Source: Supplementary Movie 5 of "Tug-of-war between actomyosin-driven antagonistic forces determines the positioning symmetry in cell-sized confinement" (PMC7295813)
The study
The authors enclose cytoplasmic extract of metaphase-arrested Xenopus laevis eggs in water-in-oil droplets, flattened between PDMS-coated glass slides. There are no living cells. They film how actin and myosin organise in the droplet and how this relates to the position of a nucleus-like body of accumulated cytoplasmic material, which they call the "cluster". Nocodazole is added to the extracts to prevent microtubule polymerisation.

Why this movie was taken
It is one of two examples of a droplet filmed by confocal microscope before and after a cut with a pulsed UV laser (349 nm); the moment of the cut is marked in the movie. Actin filaments are labelled with TMR-LifeAct, shown in false colour (the colour scale is not given; presumably black/purple is low and yellow/white high). Single panel, one droplet. The bright central mass is presumably the cluster. Chamber height 60 µm, 20 °C. Printed clock (s:ms) runs from 0 to 399.2 s; distinct images appear to be about 0.8 s apart. Scale bar 100 µm.

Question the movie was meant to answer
How is actin distributed in the droplet over time before the laser cut, and what, if anything, changes at and after it?

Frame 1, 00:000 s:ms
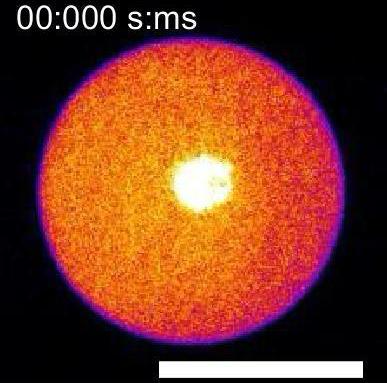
This droplet of metaphase-arrested egg cytoplasm has gathered a dense body near its middle, while actin fills the rest of its interior out to the boundary. The droplet is about 150 µm across and the cluster, strongly labelled by LifeAct, just under 30 µm. Its signal is saturated, so actin density inside it cannot be judged. In other work on such extracts, actin filaments nucleate throughout the cytoplasm, myosin II pulls them into a contracting network that drags material inward, and turnover returns subunits for new assembly. Such contraction probably built this cluster. With nocodazole present, microtubules should not be positioning it, leaving actomyosin as the main candidate.

The cluster now sits close to the centre, displaced by only several micrometres. LifeAct signal is broad but uneven: it falls off toward one flank of the droplet, with no distinct ring, gap or cable between cluster and edge. That asymmetry may mean less actin there, or uneven illumination; one frame cannot say, nor can it show flow or contraction.

The UV cut will test whether the network bears tension and mechanically links the cluster to the boundary. If so, severing it should make network or cluster move; if not, little should change beyond local damage or bleaching.

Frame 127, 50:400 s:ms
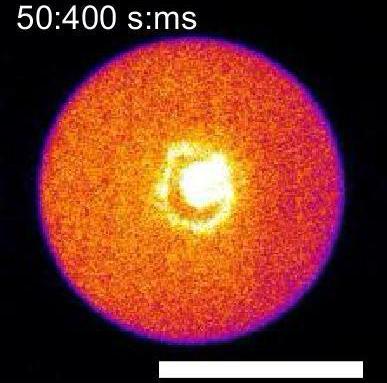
Before any cut is marked, the droplet's actin gathers into a ring that closes on the cluster. Faint patches already lie about 50–60 µm from the droplet's centre on some sides by 10–20 s, so the wave starts well out toward the boundary, as reported for related droplets [PMC13639344]. By about 25 s it is a broken ring roughly 70–75 µm across. It then becomes more continuous and brighter as it shrinks to about 40 µm by 50 s, its radius falling at around 0.7 µm/s. Myosin is probably pulling a percolated band of network inward, compacting actin as the circumference shortens, though an inward-travelling wave of assembly could add to the signal.

The network outside keeps nearly the same LifeAct level with no emptied zone, which suggests new filaments replace those drawn inward. Contraction here therefore looks pulsed rather than smoothly continuous. At 22–26 s the ring's centre lies about 7 µm from the droplet's centre, on the side away from the off-centre cluster, so it meets the cluster on one side first. The cluster has barely moved, but its saturated core looks smaller, perhaps from compaction or bleaching.

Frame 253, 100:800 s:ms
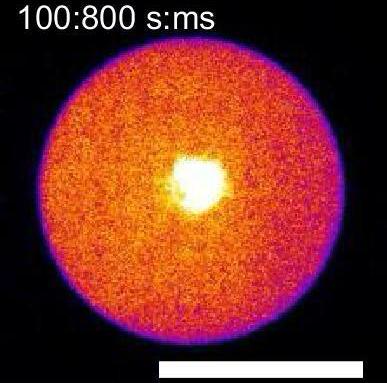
The contracting ring finishes its inward trip by merging with the cluster, so one pulse ends here, still before any marked cut. The ring narrows from about 40 µm across to a closely fitting shell by 75–84 s, its radius now falling at only some 0.2 µm/s. Slowing is expected as a shrinking ring has less length left to shorten, but the compact cluster probably resists too. The gap closes last on the side opposite first contact, toward the droplet's centre.

The combined mass is about 30 µm across by 100 s, close to its starting size. Ring actin has probably been packed onto the cluster, with compaction or disassembly offsetting the gain, although saturation hides turnover inside. Its middle lies roughly 2 µm nearer the droplet centre, perhaps from a small pull, but partly because material joined that side. The outer network keeps its LifeAct level, consistent with continued replenishment, and no second ring has appeared.

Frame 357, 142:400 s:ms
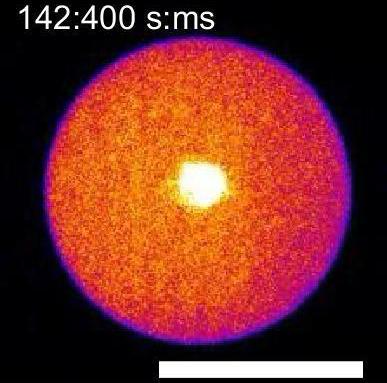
After the ring merges, the cluster consolidates, and before this interval ends a second wave starts far from it. From about 120–128 s a faint LifeAct band appears some 60 µm from the droplet's centre, about 15 µm inside the boundary, on the sides facing away from the dim flank. It reaches about 50 µm by 134 s, moving inward at roughly 0.8 µm/s. In related droplets such waves are attributed to actin assembly beneath the boundary followed by myosin accumulation [PMC13639344], which would fit this peripheral start. No closed ring has formed.

Meanwhile the saturated body shrinks gradually from nearly 30 to about 24 µm across, losing roughly a third of its projected area, and the looser actin fringe on its centre-facing side narrows. Myosin is probably squeezing the newly delivered network tighter, with disassembly returning actin to the cytoplasm. A fall in LifeAct signal, from turnover or bleaching, would also shrink the saturated area.

The cluster remains off-centre by a few micrometres. Its small approach to the centre partly reflects greater loss on its outer side, so these frames show little net force on it. At 142 s the whole droplet shifts by about 3 µm, carrying the cluster along, which is not centring. No cut is marked yet.

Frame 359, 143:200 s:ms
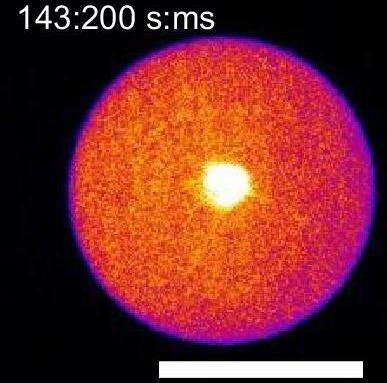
The actin network and cluster show no visible new response here: the entire droplet shifts about 12 µm in 0.8 s, carrying the cluster the same distance. The cluster keeps its position relative to the boundary and its size of about 24 µm, with the narrow actin fringe still on its centre-facing side. Such a fast, rigid displacement without deformation is most simply a stage move, probably to line the droplet up for the laser, rather than actomyosin moving the cluster. No cut is marked, and the LifeAct signal shows no gap or closed ring.

The shift does bear on an earlier doubt. The dim flank now covers a wider strip of the droplet, and faint straight stripes stay nearly fixed in the field instead of travelling with the cytoplasm. Uneven illumination or detection therefore probably explains much of the asymmetry. The faint second wave is different: its band, now about 43 µm from the droplet's centre on the side away from the dim flank, is curved and keeps moving inward.

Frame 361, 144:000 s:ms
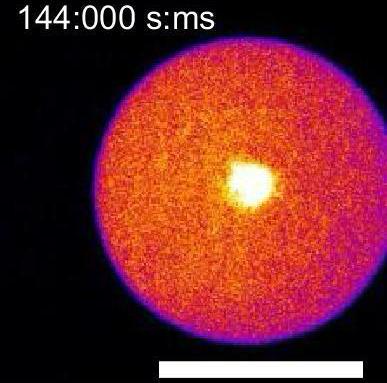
The actin network and cluster show no visible mechanical response to the continuing move: the whole droplet travels another 12 µm or so in 0.8 s, in the same direction as before, and the cluster goes with it. The cluster stays about 4 µm from the droplet's centre and remains roughly 23–24 µm across, with its thin actin fringe still on the centre-facing side. Two equal, rigid steps in succession fit repositioning of the stage, probably to aim the laser. Actomyosin pulling would be expected to move the cluster relative to the boundary or distort the network.

The LifeAct signal shows no gap or recoil, and the second wave is still only a faint band about 43 µm from the droplet's centre. No cut is marked, so network tension remains untested. The dim flank now extends slightly out of view. It still covers a wide strip after the move, which again favours uneven illumination or detection over a local lack of actin.

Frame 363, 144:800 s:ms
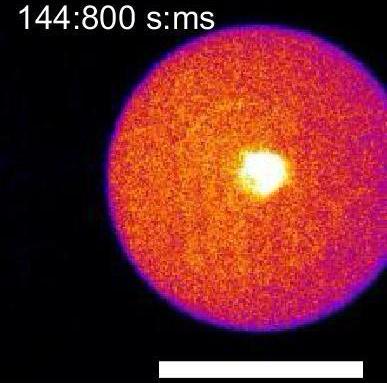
The actin network and cluster still show no mechanical response to the move: the whole droplet travels a further 8–9 µm in 0.8 s, somewhat less than in the two previous steps, and the cluster travels the same distance. The cluster stays about 4 µm from the droplet's centre and keeps its size and its thin, centre-facing actin fringe. A local actomyosin pull should change that offset or distort the network, so the stage is probably still being moved to place the droplet for the laser.

The outer network keeps its LifeAct level, with no gap, recoil or closed ring. Slightly denser patches lie roughly 40–42 µm from the droplet's centre, partway between cluster and boundary. They are hard to tell from noise in one frame, but they sit where the second wave should have arrived. The cut is still not marked, so whether this network carries tension onto the cluster remains untested.

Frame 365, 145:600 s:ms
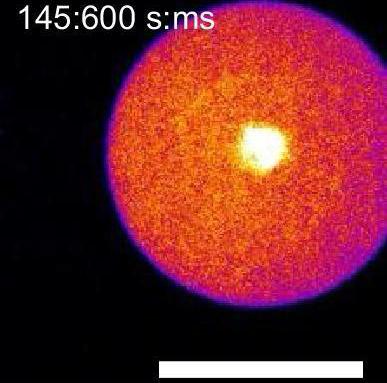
The actin network and cluster again show no visible mechanical response to the move. The whole droplet travels about 12 µm in 0.8 s, now roughly at right angles to the earlier shift toward the dim flank, and the cluster moves equally. The cluster stays about 4 µm from the droplet's centre and keeps its size. At about 15 µm/s, this motion is some twenty times faster than the ring's earlier contraction, and the change of direction without distortion further favours the stage being steered to aim the laser.

The denser LifeAct patches about 40 µm from the droplet's centre, on the side away from the dim flank, travel with the cytoplasm through these moves. They are therefore actin rather than uneven illumination, and they form a short arc that continues the second wave seen farther out in the preceding seconds. No cut, gap or recoil is visible.

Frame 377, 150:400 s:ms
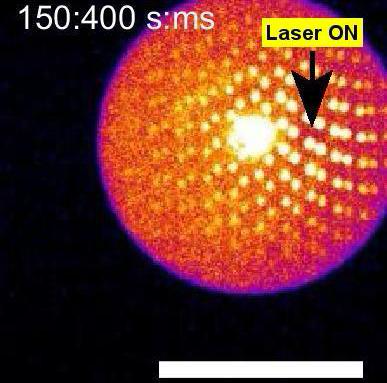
The actin network's second contractile wave is well under way just before the cut. Its arc, on the side away from the dim flank, moves from about 43 to 35–36 µm from the droplet's centre between 144 and 149.6 s, more than 1 µm/s, and stays with the cytoplasm through the repositioning. A weaker segment at 36–38 µm is also visible from about 147 s on the side toward the dim flank. Myosin is probably gathering replenished network at both places. Between that segment's end and the arc there is a stretch with no detectable band, although the first ring could be seen there at this radius; the droplet now sits in dimmer light, so the ring may be open already or merely hidden.

At 150.4 s the laser is on, marked about 30 µm from the cluster in that stretch, near the ring's radius. The regular array of spots is probably laser-excited light seen through the confocal's pinholes, not new actin foci. The cluster remains a few micrometres off-centre, and no gap or recoil is visible, but this glare could hide early network damage.

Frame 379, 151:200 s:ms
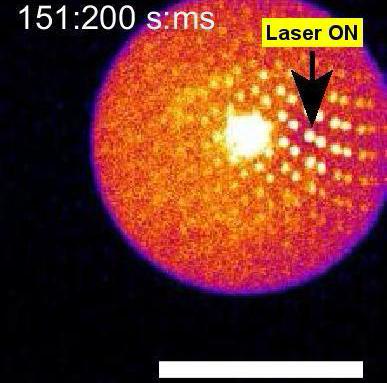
The actin network shows no clear mechanical response in this first 0.8 s after the laser was first marked on. The droplet's boundary moves about 3 µm away from the marked site and the cluster follows by 2–3 µm, so their relative positions match within the uncertainty caused by glare at the cluster's edge. Recoil should displace the cluster relative to the boundary, so this is more likely a shift of the whole droplet, perhaps the sample being stepped beneath the beam.

The spots dim on the side away from the target but keep their column positions instead of following the cytoplasm, which further favours an optical origin over actin foci. As that glare recedes, the second-cycle arc remains visible about 35 µm from the droplet's centre. It therefore probably contains real, dense actin that the pulse has not immediately dispersed. Persisting spots still hide whether filaments at the target were severed, so the absence of a visible gap does not yet show an intact network.

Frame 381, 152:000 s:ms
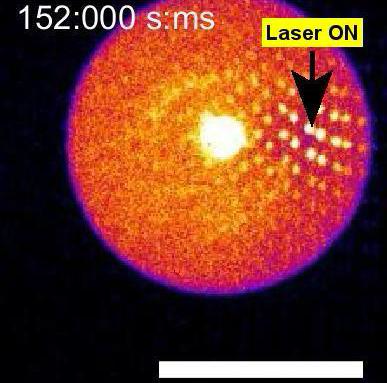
The actin network still shows no clear recoil while the laser is on. The droplet moves about 12 µm away from the marked site in 0.8 s and the cluster moves with it, staying roughly 3–4 µm off-centre and 22–23 µm across. The marked site now lies about 43 µm from the cluster instead of about 30 µm, supporting the idea that the sample is being stepped under a fixed beam. The laser is probably drawing a cut outward through the network toward the boundary.

The second-cycle arc travels with the cytoplasm and is clearer, about 33–35 µm from the droplet's centre, so its inward movement continues during the cut. Fainter bands on the adjacent side, near the segment seen before the laser, probably belong to the same forming ring. LifeAct signal is low between the glare spots near the target, but bleaching or the dim illumination there could explain this as well as severed filaments.

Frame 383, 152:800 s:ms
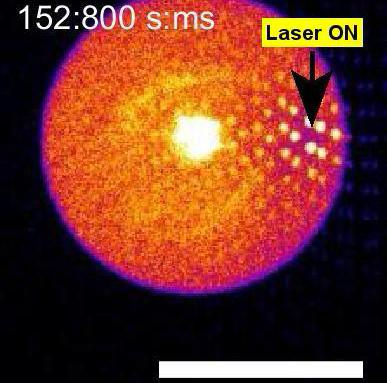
The actin network still shows no visible recoil as the laser path nears the droplet's boundary. The droplet moves another 12 µm or so in 0.8 s and the cluster moves with it, still about 3–4 µm off-centre and of similar size. The marked site is now about 56 µm from the cluster and only some 16 µm from the edge, as expected if an outward cut is being drawn by moving the sample. A strong elastic pull on the cluster should have begun to change its offset, but a slow, viscous response could take longer.

The regular spots now continue faintly into the oil, where there should be no actin, and keep their columns, which firmly supports an optical origin.

The second-cycle arc stays about 33–36 µm from the droplet's centre. The fainter segment on the side nearer the cut, at a similar radius, was already there before the laser, so the ring is fragmentary for reasons of its own as well as any cut, and myosin is probably still gathering it. Severing remains unresolved beneath the glare.

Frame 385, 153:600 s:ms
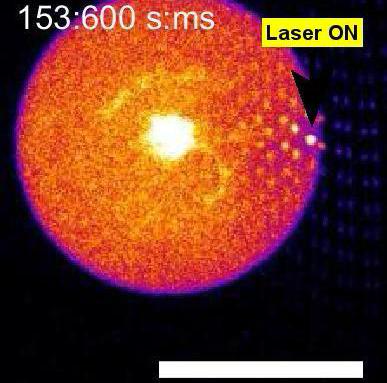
The actin network's second, still fragmentary ring sharpens as the cut reaches the droplet's edge. The arc opposite the cut narrows into bands about 31–34 µm from the droplet's centre. The segment on the side nearer the cut becomes a distinct curved band at about 33–36 µm. Myosin is probably compacting network into these bands, though a change in what the focal plane catches could also sharpen them.

One end of the curved segment bends inward, with a faint strand apparently leading to the cluster. This could be a new mechanical link, or part of the ring sagging inward after being severed; one frame cannot decide.

The droplet moves another 12 µm and the cluster goes with it, still about 3 µm off-centre. The marked site is now about 69 µm from the cluster and within roughly 5 µm of the boundary. The cut has therefore probably spanned the outer network without rapid elastic recoil of the cluster, although a slow response remains possible.

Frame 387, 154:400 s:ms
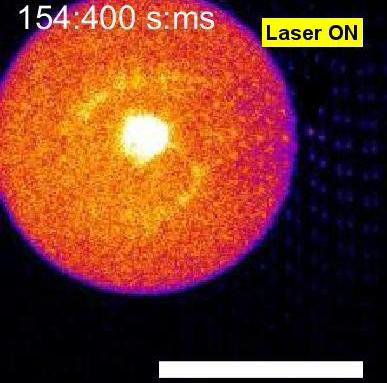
The second actomyosin ring is still contracting while the cut leaves no visible gap. The laser spot, fixed while the sample moves, now lies about 6 µm outside the droplet in oil, so the cut has probably crossed the boundary. With most glare gone from the cytoplasm, LifeAct signal continues along the path without a visible slit. Its dimness near the edge could be bleaching, severed filaments or the weak illumination seen earlier. Filaments may have been cut without the viscous network opening, or gaps may have refilled quickly.

The arc opposite the cut now lies about 30–33 µm from the droplet's centre, against about 35 µm just before the laser, an inward rate near 1 µm/s that is comparable to the first ring. The segment nearer the cut lies at 33–35 µm, and its faint strand to the cluster is no longer distinct, weakening the idea of a new link.

The cluster moves 12 µm with the droplet and stays about 2–3 µm off-centre, so it shows no rapid recoil.

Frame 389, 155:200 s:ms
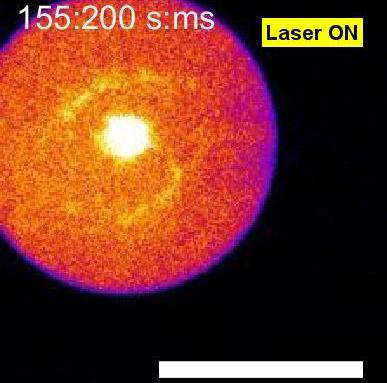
The second ring continues to form as separate, sharper arcs instead of a closed circle, and the cut has left no visible slit. Glare has vanished although the laser is marked on, so the path to the boundary can be read more clearly. Instead of a dark gap it shows a faint, narrow line of raised signal, running radially through the outer cytoplasm where no line stood before the laser. This may be light-altered material or actin gathered along the damage; either way it marks where the beam passed. Severed filaments may have relaxed without the viscous, fast-turnover network opening.

The arc opposite the cut lies about 29–33 µm from the droplet's centre, while the segment nearer the cut reaches back to about 39 µm, making the band more spiral than circular. Its inner end bends toward the cluster, and the faint strand between them shows again, so I dismissed it too soon last time. The ring is open on the cut side, as severing would predict, but it is also incomplete elsewhere, no band was detectable there before the laser, and illumination there is weak.

The cluster moves about 10 µm with the droplet, staying about 2.5–3 µm off-centre, with no clear recoil.

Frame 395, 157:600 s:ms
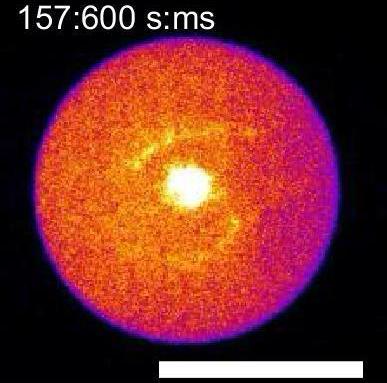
With the laser off, the second, incomplete ring keeps contracting. The arc opposite the cut draws in from about 30–32 to 27–29 µm from the droplet's centre in 2.4 s, near 1 µm/s, matching its rate before and during the cut. Severing has therefore not visibly slowed it, as expected if myosin shortens the network locally and does not need an intact ring.

The segment nearer the cut also moves inward: its trailing part shrinks from about 39 to 35–37 µm, and patchy extensions make the band less spiral. Its tip still bends inward, but the strand to the cluster has faded, so a lasting link looks doubtful. The ring remains open toward the cut.

The faint radial line along the cut path has travelled with the cytoplasm through the roughly 39 µm jump of the whole droplet, probably the stage returning, so it belongs to the cytoplasm and not to the optics. It has already weakened by nearly half, consistent with turnover, diffusion or fading of altered material.

The cluster lies about 2.5 µm off-centre, roughly 1 µm closer to the droplet's centre than before the laser. That is too small, and too mixed with changes at its saturated edge, to call recoil. The dim flank widens again, so low LifeAct signal there cannot be read as actin loss.

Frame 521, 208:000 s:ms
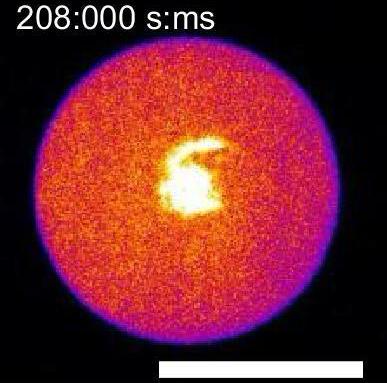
The second ring keeps contracting but fails to close. Its patches join into a continuous C around the cluster by about 174–182 s, leaving an opening only toward the cut, where the free ends stay roughly 30–40 µm apart. The first ring closed fully, also through the dim flank, so the cut probably kept this one open although no slit was visible; that no band was detectable there just before the laser leaves some doubt. The study's other cut droplet likewise has closed rings before its cut and a ring open toward it afterward. The faint line along the cut path fades out within about 20 s.

Most inward travel is over by about 182 s. The side opposite the cut reaches the cluster first, then one arm folds onto it by about 200 s. The other remains a hook attached at its base. Its tip withdraws about 10 µm along the arm between 169 and 207 s, while the arm itself comes only about 4 µm closer to the droplet's centre. Myosin is therefore probably shortening the severed arm along its own length: without continuity across the gap, tension along the arc no longer adds up to an inward pull.

The cluster's own edge barely moves, so the asymmetric mass mainly reflects added actin.

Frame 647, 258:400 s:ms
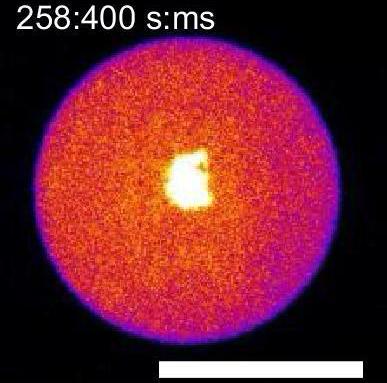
The second ring's remaining arm folds onto the cluster, ending this cycle without a closed ring. The hook goes on shortening along its length, its tip retreating about 10 µm in 50 s, and the space beneath it fills from the attached base outward. By about 242 s only a small notch remains at its open end, and it persists at 258 s. Myosin probably shortens the arm and compacts it against the cluster, while disassembly may remove some of its actin.

The combined mass settles at about 24 by 30 µm, with a nearly flat face toward the cut, as expected if little network arrived from that side. Its ends approach only from about 30 to 25 µm apart, which contraction within the mass can do without a bridge across the gap.

The mass's edge opposite the hook draws in by 3–4 µm, through compaction, mutual pulling or loss of actin; saturation prevents a choice. Outside, LifeAct signal falls by only a few percent, continuing a slow decline under way since the start, so bleaching is likely and replenishment probably continues. No third ring is distinct yet.

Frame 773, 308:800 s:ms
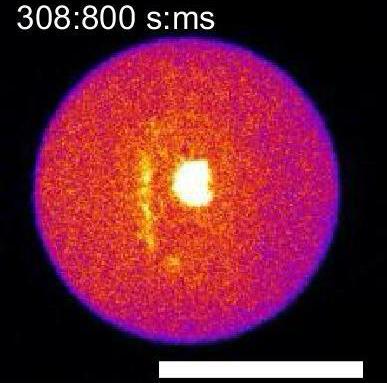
The actin network launches a third contractile wave after a quiet spell, so neither the cut nor the incomplete second ring has stopped the cycle. It first shows by about 270–280 s as a faint arc 55–60 µm from the droplet's centre, again well out toward the boundary, on a flank at right angles to the cut. Patches then appear on the side opposite the cut, some 40 µm from the centre by 286 s, travel inward at roughly 0.8–0.9 µm/s, and brighten into a band about 45 µm long. At a fixed radius the waves come about 127 s apart and then about 145 s, probably the time turnover needs to rebuild a contractile network for myosin.

The band is nearly straight, its middle ahead of its ends, and stands about 13 µm from the cluster. Fainter patches beyond its ends also move inward, but none is distinct toward the cut. Weak illumination there hides faint actin, though the first ring was visible through it.

The cluster's notch fills and the mass compacts to about 20 by 23 µm. Its edge facing the band retreats roughly 4 µm while the cut-facing edge stays nearly put, so no pull toward the band is visible. The outer LifeAct level dips slightly, from bleaching or network depletion.

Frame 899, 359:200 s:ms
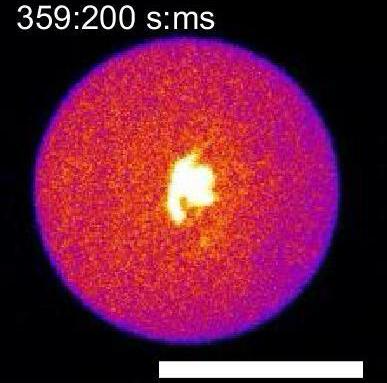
The third contractile wave delivers another one-sided load of actin to the cluster and, like the second, has not closed into a ring. The patches beyond the band's ends join it by about 342 s, so it bends from nearly straight into a C around the cluster. It slows to roughly 0.3–0.4 µm/s, as the first ring did near its target, while LifeAct saturates. Contact begins in its middle and at one end by about 350 s; the other end remains a hook over a small notch, with a thin spur at the merged end.

Before contact, the cluster's cut-facing edge shifts about 1 µm away from the band while the facing edge retreats further. The cluster is therefore probably being pushed by inward-moving network as well as compacted, though the shift is small.

One faint patch on an adjacent side also travels inward, reaching the radii the second wave crossed near 155–160 s almost 200 s later. Toward the cut there are at most patches at the edge of detection. Repeated asymmetry fits lasting damage. Weak illumination is not enough to explain it, since the first ring was seen on that side, and the study's other cut droplet also makes a later wave open toward its cut. An uncut run of this same droplet is still missing.

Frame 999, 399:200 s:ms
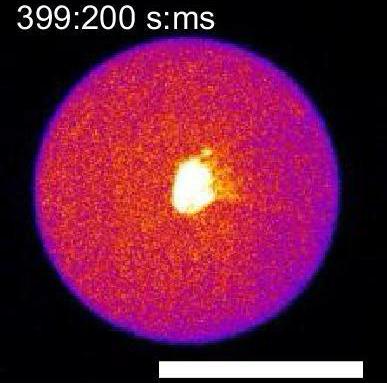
The third wave finishes by drawing in actin from the cut side too, weakly and late. By about 366–373 s a faint, broken arc lies 8–10 µm from the cluster's cut-facing edge, with patches at its ends. The adjacent-side patch moves in at roughly 0.5 µm/s and merges beneath the hook by about 392 s, while the arc condenses into a loose fringe against the cluster. A faint, fragmentary ring thus nearly encircles the cluster after all. The network there has probably regained contractility through filament turnover, although dim illumination makes its actin look sparser.

The hook folds in and its notch fills by 399 s, as the saturated mass compacts from about 24 by 36 to 20 by 29 µm. The cluster remains about 4 µm off-centre, so neither the cut nor these lopsided deliveries lastingly displaced it. No fourth ring is distinct yet.

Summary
In this egg extract, actin probably assembles in the droplet while myosin pulls it inward in pulses, and turnover then rebuilds the network. The movie shows three inward waves. Each is first detectable well out toward the boundary, about 50–60 µm from the droplet's centre, as reported for related droplets [PMC13639344]. The first is a broken ring by about 25 s, closes, and merges with the off-centre cluster by 75–84 s. The second appears by about 120–128 s and has come in to about 35–38 µm when the laser is marked on, from 150.4 to 155.2 s, and drawn outward as the sample moves. It keeps contracting at about 1 µm/s but forms only a C, open toward the cut by 174–182 s. One free arm shortens along its own length more than it moves inward, and both have folded onto the cluster by about 242–258 s. The third appears by about 270–280 s, strongest opposite the cut, and a faint arc joins from the cut side by 366–373 s. After each delivery the cluster compacts. It ends about 4 µm off-centre, with no clear recoil at the cut.

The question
The movie answers this partly. Before the cut, LifeAct signal fills the droplet, is saturated in the cluster, and gathers periodically into inward-moving rings. At the cut no slit opens; a faint line of raised signal marks the beam's path by 155 s and fades within about 20 s. The cluster shifts by only about 1 µm, which its saturated edge makes uncertain. Afterwards the second ring stays open toward the cut, so the cut probably broke its continuity without stopping local contraction. The first ring closed through the same dim flank, so weak illumination alone is a poor explanation, and the study's other cut droplet also changes from closed rings to rings open toward its cut. Some doubt remains: the second ring was patchy before the laser, with no detectable band where the cut was made. Outer signal falls steadily, by about a quarter overall, from bleaching or actin loss.

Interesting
1. Waves recur about 127 and then 145 s apart in metaphase-arrested extract, so cell-cycle oscillation is an unlikely pacemaker. The time to regrow a connected network may set the interval. The recurrence is clear, but two intervals leave its regularity weak, whether the cut lengthened the second is unknown, and the mechanism is a guess. Altering actin nucleation, disassembly or myosin activity should test it.

2. The open second ring keeps contracting, its free arm along its own length, and weak contraction appears on the cut side about 200 s later. Force may be generated locally, a closed ring may be what turns it into an even inward pull, and turnover may restore connectivity. I am fairly confident of the first, less of the others. Cutting closed rings at several radii and angles under even illumination, with uncut and low-power controls, would test them.

3. The cluster stays roughly 20–30 µm across despite three deliveries, so disassembly and compaction may balance input. Saturation and bleaching make this tentative. Unsaturated volume imaging, with photoactivated actin to follow its loss, would separate them.

